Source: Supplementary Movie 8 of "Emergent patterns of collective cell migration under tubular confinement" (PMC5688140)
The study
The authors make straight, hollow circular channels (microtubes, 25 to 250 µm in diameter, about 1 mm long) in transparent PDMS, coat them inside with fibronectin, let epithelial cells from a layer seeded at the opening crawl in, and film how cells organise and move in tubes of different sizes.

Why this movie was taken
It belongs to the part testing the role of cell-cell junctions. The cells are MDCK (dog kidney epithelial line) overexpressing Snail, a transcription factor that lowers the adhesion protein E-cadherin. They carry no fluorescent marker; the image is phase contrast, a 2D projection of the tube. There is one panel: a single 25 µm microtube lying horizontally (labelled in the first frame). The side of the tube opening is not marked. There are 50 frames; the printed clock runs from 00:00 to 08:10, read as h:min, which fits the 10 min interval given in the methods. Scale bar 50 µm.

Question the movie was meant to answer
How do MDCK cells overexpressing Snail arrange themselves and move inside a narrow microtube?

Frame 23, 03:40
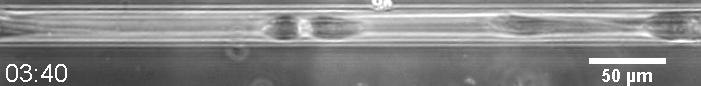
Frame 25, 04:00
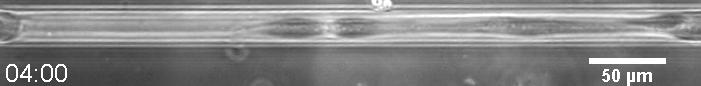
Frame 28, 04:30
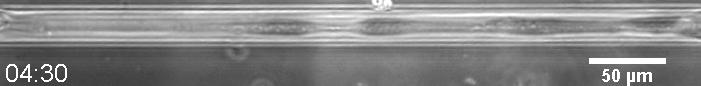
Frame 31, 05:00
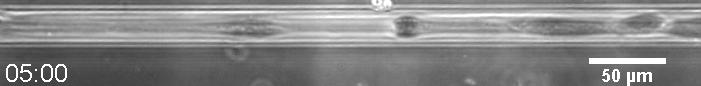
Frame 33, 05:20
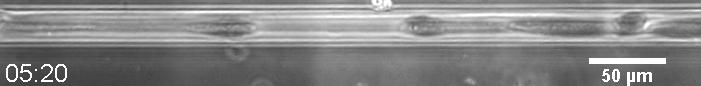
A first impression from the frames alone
The bridge spot shifts toward one daughter before that daughter alone collapses: possible one-sided bridge release under tension. Seen: a phase-bright spot sits in the strand between the separating daughters. It is about 7 µm nearer the front daughter at 04:50 and gone at 05:00, when the front daughter collapses to about 15 µm long. The rear daughter does not collapse but moves on faster. Loss follows the first visible cleft by about 80 min. Established: cytokinetic bridges can bear tension, and cutting usually happens beside the midbody. Inference: the rear-daughter side may have been released first, leaving the midbody with the front daughter, whose shortening would be recoil. Opposed crawling along one axis would make the tube a natural bridge-pulling device. Coincident rear retraction remains possible.

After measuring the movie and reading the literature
Daughters pull a bridge apart; one shrinks
In one dividing cell in a narrow tube, the two daughters crawl apart on a thread that stretches to nearly 60 µm; a bright dot on it ends up nearer one daughter, and within ten minutes the thread is gone and that daughter has drawn in its rear, but a neighbour with no visible division thread made similar retractions, so the cause is untested.

The cause of this event is untested, and the one available test of a finished one-sided cut came out against it. What follows rests on one division.

A Snail-expressing MDCK cell divides along a 25 µm tube and its daughters move apart. Between them runs a strand with one phase-bright body, as expected of a cytokinetic bridge and midbody, though nothing is labelled. From 04:00 to 04:40 the body stays within 1.6 µm of mid-gap while the gap grows from 12 to 47 µm. In the next interval it moves with the front daughter: the front arm barely changes, the rear arm lengthens from 25 to 38 µm, and the body lies about 9 µm off centre, at every edge threshold. By 05:00 strand and spot are gone. The gap widens by 22-25 µm in that interval, about twice the earlier rate. The front daughter rounds from the bridge side while its leading process stays out, then re-spreads by 05:30. How much it shortens depends on threshold, 15-56%. The rear daughter steps 10 µm and stays faster, though it was already accelerating.

The joint outward steps favour parting of a loaded bridge, linked to the front daughter's retraction. Against this, abrupt retraction also occurs without a visible division bridge: 2 of 39 bridge-free intervals, both in one neighbour, combine a rear step of at least 10 µm with at least 30% shortening. Retraction may have broken the bridge rather than followed its break; ten-minute sampling cannot order them.

One-sided release is weaker. At 04:50 strand remains on both sides of the spot, so the shift shows unequal stretching, not a completed cut. A dot later sits at the front daughter's rear, as inheritance would predict, but none is distinct at 05:00 and similar dots sit on the rear daughter and the bridge-free neighbour.

The paper uses this movie for single-cell migration and pooled speeds and treats division as a velocity dip; its supplementary captions mention no such event. Pulled bridges, recoil and one-sided cutting are known (the nearest paper), as is rupture by traction. What is left is one example of bridge loss 70-80 min after cleavage with no visible pause in separation, whereas HeLa daughters pause first and phase-visible cuts come later. No second bridge was usable in three other movies. This is a lead, to be settled by fast imaging of tubulin and ESCRT-III.

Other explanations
1. Ordinary rear retraction of the front daughter that coincided with, or itself broke, the bridge (0.3 for coincidence alone; as the cause of the break it cannot be ordered). For: the bridge-free neighbour steps 20.1 then 11.0 µm at f20-22 and 11.0 at f12-13; 5 of its 21 intervals are 10 µm or more. Against: the mother before mitosis has 0 of 18, and no bridge-free interval shortens by 50% (0 of 39; front daughter 53% at the same threshold, which is threshold-dependent). The neighbour's f21 event coincided with the mother's rounding, so loss of a contact there is possible.

2. Spot is a vesicle, not a midbody (0.2). For: bodies hold similar granules; abrupt jump. Against: begins in the cleft and stays within 1.6 µm of mid-gap for five frames.

3. The shift at f30 is unequal stretching or sliding on an uncut bridge (0.65 for what f30 itself shows). For: strand on both sides.

4. Bridge thinned out of view or left focus rather than parted (0.1). Against: abrupt loss, flat lane afterwards.

5. Drift, splice or display artefact (below 0.03).

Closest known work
Nearest: PMC9730121 (review; passages opened). Daughters pull on the bridge, HeLa bridges bear about 1.4 nN and recoil when laser-cut, ESCRT cuts one side first, more separation delays cutting, and daughters stop separating about 10 min before it; traction-driven fission discussed. Same: pulled bridge, recoil, one-sided cut. Different: the studies described there use flat substrates; here separation continues to the last frame before loss.

PMC5823655 (passages opened): traction stretches and ruptures fibroblast bridges without ESCRT, after suspension had dissolved the midbody. Different: pre-treatment, no tube.

PMC10908825 (passages opened): HeLa microtubule cut about 90 min after furrowing, membrane cut seen in phase about 185 min after that. Here 70-80 min, one event, other cells.

PMC6174351 (passages opened): one-sided cutting gives one daughter the midbody.

PMC3382600 (passages opened): confined HeLa division; no bridge release in the passages found.

PMC6863396 (abstract opening only): rear retraction and membrane tension.

Left as new: one unlabelled example in a 25 µm tube, with early loss and no pause in separation at 10 min sampling.

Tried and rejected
1. Missing rear arm at f30 as proof of one-sided cutting: came out against, both arms present (cleaner template than a check, whose front half was ambiguous).
2. Midbody found in the front daughter afterwards: control tips carry equal dots; not shown.
3. Collapse specific to the bridged cell: came out against, 2 of 39 bridge-free intervals are comparable.
4. Exact halving of the front daughter: not robust, 15-56% by threshold.
5. Tracker positions of the rear daughter after f36 dropped where segments merged; edge list used.
6. A second bridge in other movies: none usable.

